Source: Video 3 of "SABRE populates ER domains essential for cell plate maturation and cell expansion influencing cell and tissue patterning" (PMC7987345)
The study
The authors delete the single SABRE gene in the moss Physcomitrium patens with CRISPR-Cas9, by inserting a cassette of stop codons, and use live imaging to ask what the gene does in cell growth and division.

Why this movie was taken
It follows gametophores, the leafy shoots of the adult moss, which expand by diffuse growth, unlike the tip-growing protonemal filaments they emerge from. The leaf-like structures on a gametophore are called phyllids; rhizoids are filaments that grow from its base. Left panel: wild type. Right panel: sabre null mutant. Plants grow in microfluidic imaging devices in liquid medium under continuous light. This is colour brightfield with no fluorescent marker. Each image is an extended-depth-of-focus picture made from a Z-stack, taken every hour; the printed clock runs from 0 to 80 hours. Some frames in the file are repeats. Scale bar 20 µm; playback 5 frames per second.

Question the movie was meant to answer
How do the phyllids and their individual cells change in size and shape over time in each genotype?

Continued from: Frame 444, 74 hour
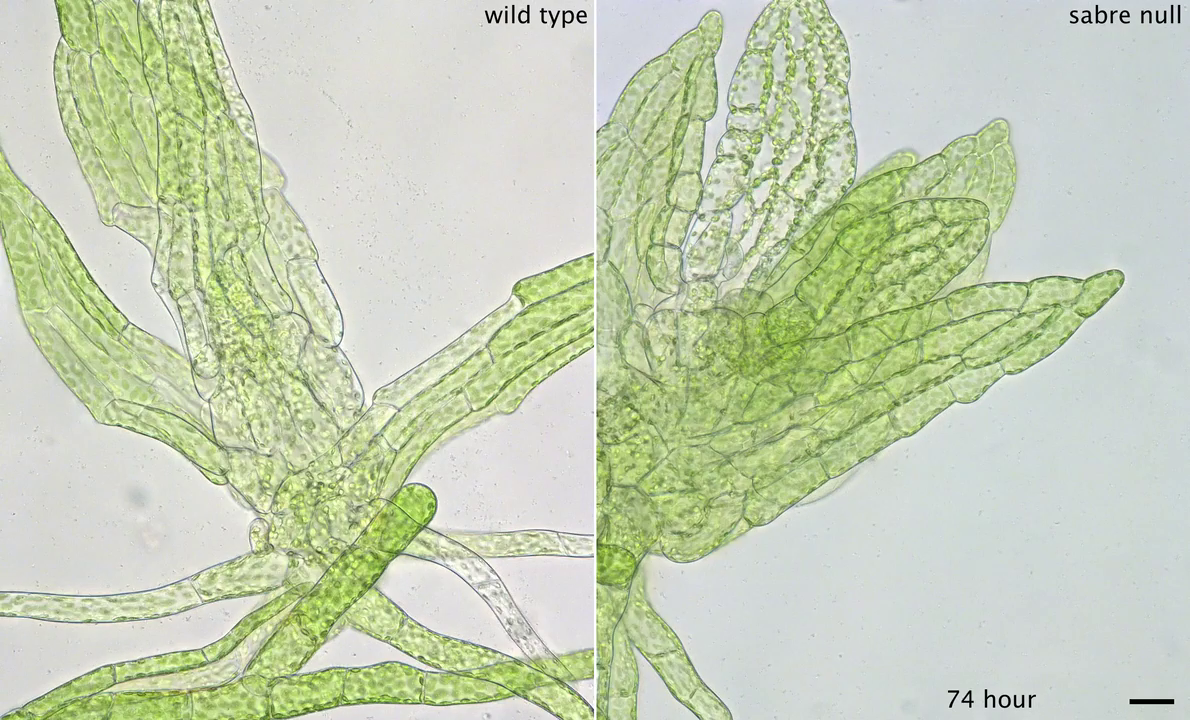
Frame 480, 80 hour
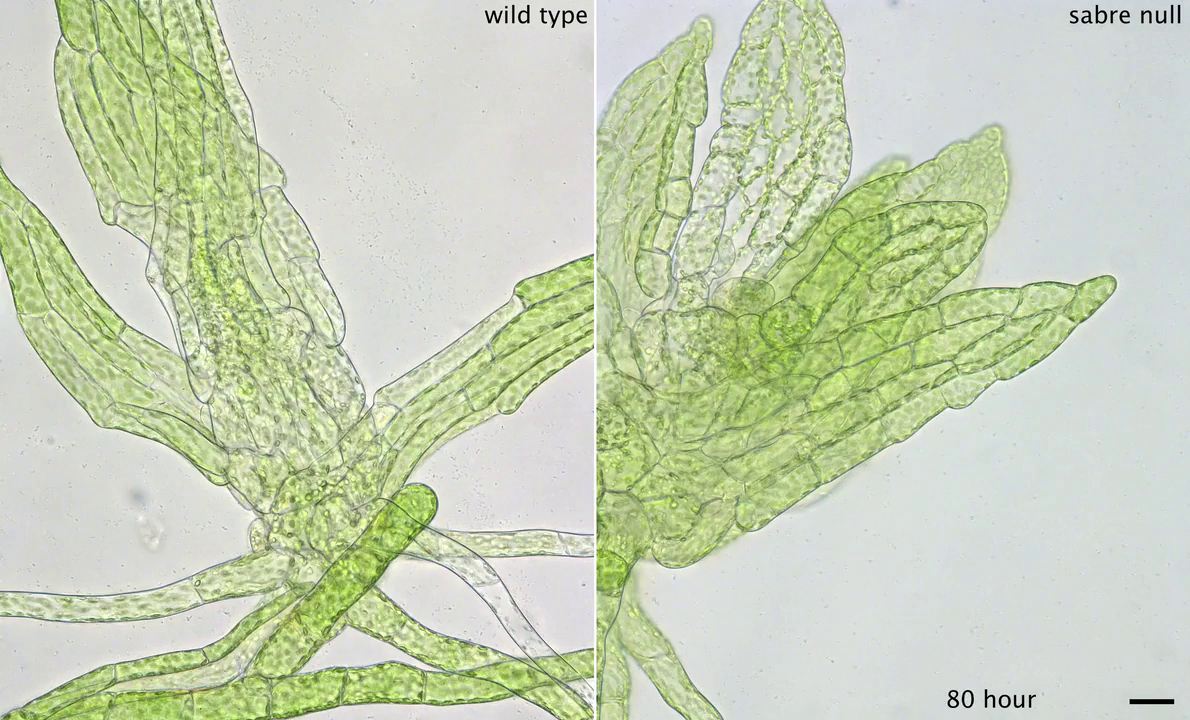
The mutant apex is still making organs even though its visible blades have nearly stopped enlarging. Small rounded, chloroplast-dense bodies beside the apex stand out more distinctly, one now rising between the larger young blade and the rounded phyllid, probably new phyllids. The mature tips drift back by about 5 µm, which supports whole-shoot movement at 74 hours. The rounded phyllid's tip hardly drifts back, leaving perhaps 3 µm of true growth in six hours. The larger young blade keeps its width and its followed cell keeps its length of about 27 µm. Most chloroplasts there still lie in strands and along the walls, with more scattered over the margin cells, so these cells are active without clearly expanding.

In the wild type, the central blade is slowing too: a tooth on its margin climbs only 4–5 µm past the motionless older blade, and the cell near its base holds at about 45 µm. Chloroplast-rich tissue extends farther up inside that base, probably the next phyllid elongating.

Overall, the movie fits organ initiation and lengthwise growth without SABRE, with cells that stop at shorter lengths; final wild-type blade size remains out of view.

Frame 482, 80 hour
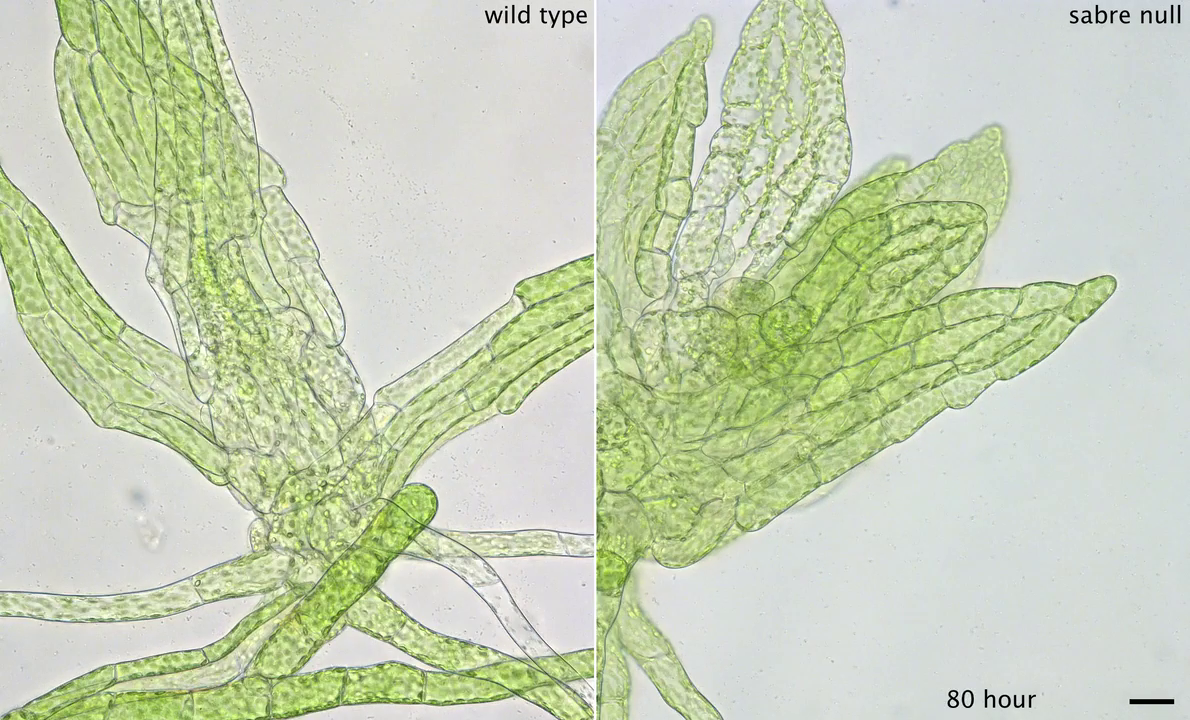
Neither gametophore has moved on in biological time: the clock stays at 80 hours, and even individual chloroplasts keep their positions in both genotypes. This is the final image held, so the stillness is not further evidence that mutant expansion has stopped; that rests on the preceding hours.

The held image does let the mutant's larger young blade be read calmly. Most chloroplasts lie in strands and along the walls around clear interiors, so the cells are probably highly vacuolate even though the blade has nearly stopped enlarging. Fully grown plant cells normally keep a large vacuole, so this shows that the mutant can build one but not why its cells stop short. A limit in how far their walls yield is one possibility and a lack of turgor another; neither was measured here, so this remains a guess.

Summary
Phyllid cells enlarge by diffuse growth: turgor stretches the wall over much of the cell surface, whereas rhizoids add wall at their tips. Both genotypes begin with elongated cells in lengthwise files. From 0 to 19 hours, the young wild-type phyllid uncurls and elongates at about 5 µm per hour, while a partly hidden mutant phyllid slows from about 3 to 1.5. In the first 10 hours, two cells at the wild-type blade's margin lengthen by 40–60%; the mutant's exposed margin cell gains about 13% by 6 hours, then stays near 40 µm. From 19 to 29 hours, wild-type margin cells lengthen by another 30–40%. A second pair of young blades advances alike at 34–40 hours, about 4 µm per hour. The wild type then climbs gradually to about 6 by 54 hours; the mutant stays near 4, then slows after 60 hours. Older phyllids mostly tilt or stay still. Probable new organs appear near the mutant apex through 80 hours. Wild-type rhizoids extend at 0–2 and from about 59 hours, each gaining a cross wall.

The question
The movie answers partly. Phyllids and cells of both genotypes lengthen along the blade. The first wild-type blade expands from a compact organ at 0 hours to one whose tip leaves the field after 27. In the second pair, a mutant cell lengthens from about 16 to 26 µm (54–71 hours) and stops; a cell near the wild-type blade's base goes from about 27 to 45 µm (50–74). The proportional gains are similar, but the mutant cell starts and ends shorter. Many cells of mature mutant blades are 25–50 µm long and two to three times as long as wide; many in older wild-type blades are 50–75 µm and narrower. This supports shorter, stubbier final cells without SABRE, with elongation still directed lengthwise. Only a few cells could be tracked, at unmatched positions and ages, both second blades left the field, and only one plant per genotype is shown.

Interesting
Mutant cells keep chloroplast strands around clear interiors from 54 to 80 hours while growth slows. They probably hold large vacuoles, so wall yielding or turgor may be limiting, or chloroplasts may simply relocate slowly. I am moderately sure of the pattern and unsure of the cause. Vacuole and wall dyes, with turgor and wall-stiffness measurements on stage-matched cells, would test it.

The young wild-type tip moves about 45 µm between 13 and 15 hours, mostly in the first hour, as the older blade tilts. Release of pressed blades seems likely, implying that contact stores strain and shapes blade posture. Removing the neighbouring phyllid and tracking cell outlines would separate bending from growth.

A probable second rhizoid emerges from behind a wild-type basal filament at about 59 hours, pauses at 63–66, then speeds up to about 10 µm per hour. None emerges in the visible mutant base, much of which is cropped, but the study's movie of younger gametophores shows a mutant bud extending a rhizoid-like filament, so SABRE is probably not required for rhizoids. Counting and timing rhizoids on many whole shoots would show whether it affects their number or speed.

